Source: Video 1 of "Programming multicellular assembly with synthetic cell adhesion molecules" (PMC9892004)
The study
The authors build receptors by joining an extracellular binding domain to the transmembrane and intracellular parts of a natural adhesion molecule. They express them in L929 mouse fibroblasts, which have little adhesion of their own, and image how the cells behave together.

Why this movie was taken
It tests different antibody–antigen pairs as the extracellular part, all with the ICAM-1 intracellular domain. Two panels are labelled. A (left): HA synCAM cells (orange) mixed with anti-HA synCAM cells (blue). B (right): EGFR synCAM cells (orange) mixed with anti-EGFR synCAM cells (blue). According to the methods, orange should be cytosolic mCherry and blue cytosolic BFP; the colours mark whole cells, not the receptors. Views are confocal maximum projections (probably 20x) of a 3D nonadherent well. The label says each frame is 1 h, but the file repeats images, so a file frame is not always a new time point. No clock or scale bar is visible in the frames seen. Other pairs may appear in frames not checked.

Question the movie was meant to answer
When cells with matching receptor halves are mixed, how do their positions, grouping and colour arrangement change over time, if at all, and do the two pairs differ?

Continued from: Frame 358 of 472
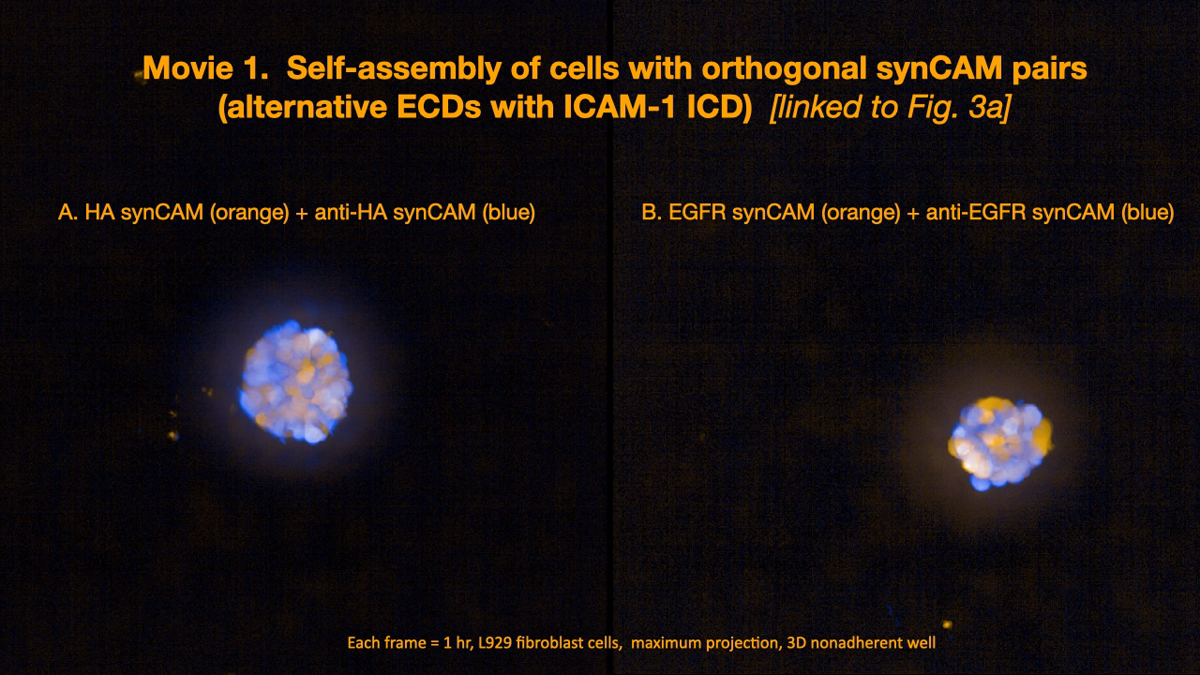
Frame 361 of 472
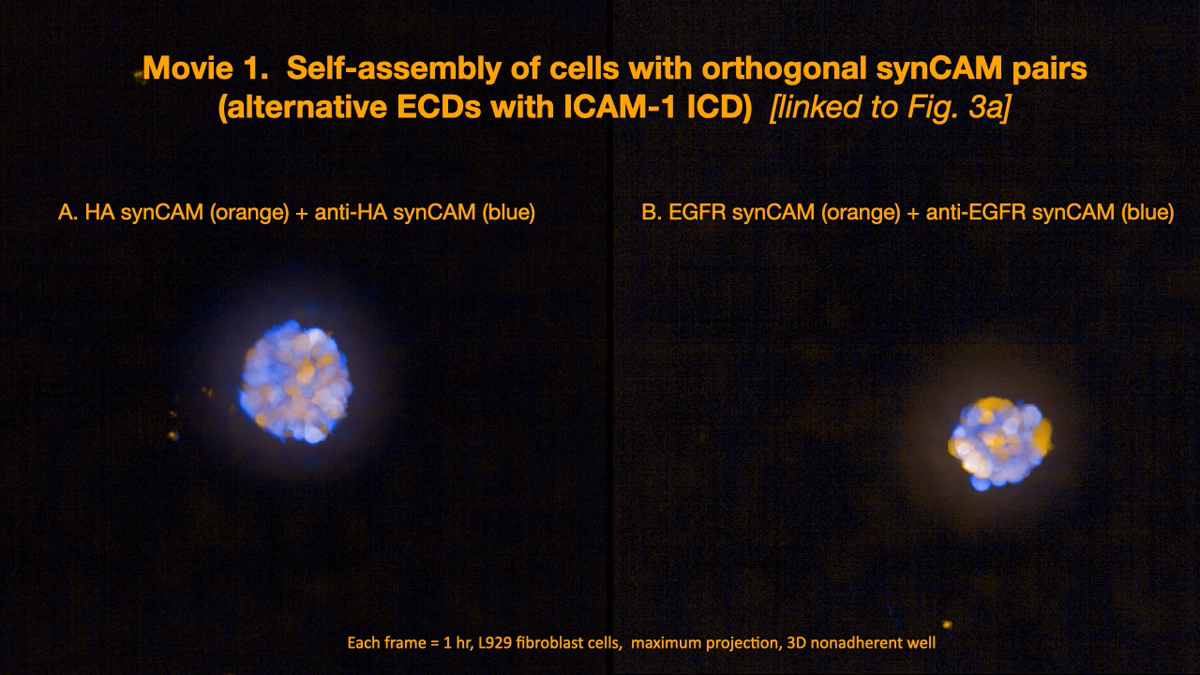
Neither spheroid visibly changes: each HA, anti-HA, EGFR and anti-EGFR cell that can be made out keeps its position, outline and neighbours. The bulging BFP cell at the EGFR/anti-EGFR edge and the broad mCherry-labelled patches along its rim are also exactly where they were. Live cells in a mass that was still shifting shape would be expected to move at least slightly between true hourly time points, so this supports the earlier reading that the file is holding its last image.

The interval therefore adds nothing about whether the antigen–antibody bonds are still exchanging or the spheroids have settled. What stands is the end state: both pairs hold their cells in compact, intermixed bodies, with many rim cells still rounded, so contact spreading is probably incomplete.

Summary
L929 fibroblasts, which have little adhesion of their own, carry matching antigen and antibody domains on ICAM-1 tails, so the designed bonds should link mCherry cells to BFP cells. Loose, intermixed groups (frames 1–70, one held image) became connected networks at the first new time point, frame 71. From there each new image lasts ten file frames until frame 301, giving 25 time points, or about 24 h if each is one hour as labelled. Arms swung and folded inward: the HA/anti-HA network contracted first, thick side before thin loop, and its loop closed by about 7 h (frame 131). The last arms merged by about 13 h (frame 191). Notches filled and corners relaxed, and both masses stopped shrinking by about 16–18 h (frames 221–241), leaving compact spheroids that then mainly turned and smoothed. This order, fast linking, then folding, then slow rounding, suggests that bonds hold cells where they meet yet allow gradual rearrangement, while cortical tension probably minimises free surface. The image is held from frame 301, so equilibrium is unproven.

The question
The movie answers the question partly. Positions and grouping change clearly: separate cells (frame 1) form open networks (frames 71–81), dense irregular masses (frame 141) and spheroids (frames 241–301). The arrangement of the two labels changes little; mCherry and BFP cells stay intermixed, apart from mCherry patches at the EGFR/anti-EGFR rim. Both pairs reach similar forms. EGFR/anti-EGFR lagged: it refolded without clearly shrinking from frame 81 to 101, and was still a long bar at frame 141 when the HA/anti-HA mass was blocky. Fewer cells (roughly 80 against 130) and one example of each prevent a fair comparison of strength. This movie has no receptor-free or mismatched-pair control. In the same paper's Video 3, L929 cells without a synCAM are still gathered beside a P-cadherin cluster, but stay round and outside it, whereas cells with a matching synCAM intermix. So gathering alone is weak evidence of binding; lasting intermixing in a compact body is better evidence. The movie doesn't show that the pairs are orthogonal or what the ICAM-1 tail contributes.

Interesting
First, assembly passes through an open, gel-like network before rounding like a slow liquid (frames 71–241). Bonds may form faster than they rearrange. I am fairly sure of the sequence, less of the cause, because no cell is seen changing neighbours and whole-body turning explains some late change. Varying affinity or receptor level, inhibiting myosin and tracking single nuclei would test it.

Second, mCherry-labelled EGFR cells change from rounded bulges to broad rim patches (frames 281–301). They are striking but not a sorted layer: mCherry cells are about as common at that rim as in the interior. The HA/anti-HA edge looks richer in BFP cells in the last two images, yet not in several before, so a different viewing face may explain it. Partner cells could still differ in cortical tension or receptor level. Confidence is low. Swapping the fluorophores, repeating with equal numbers and analysing optical sections would help.

Third, many rim cells still bulge at the end, so contacts there remain incompletely spread. ICAM-1-tail contacts may not fully overcome cortical tension, or outer cells may lack unlike partners. I am moderately sure of the bulging, unsure why. Membrane and actin imaging, with tailless and E-cadherin-tail receptors, would separate these.

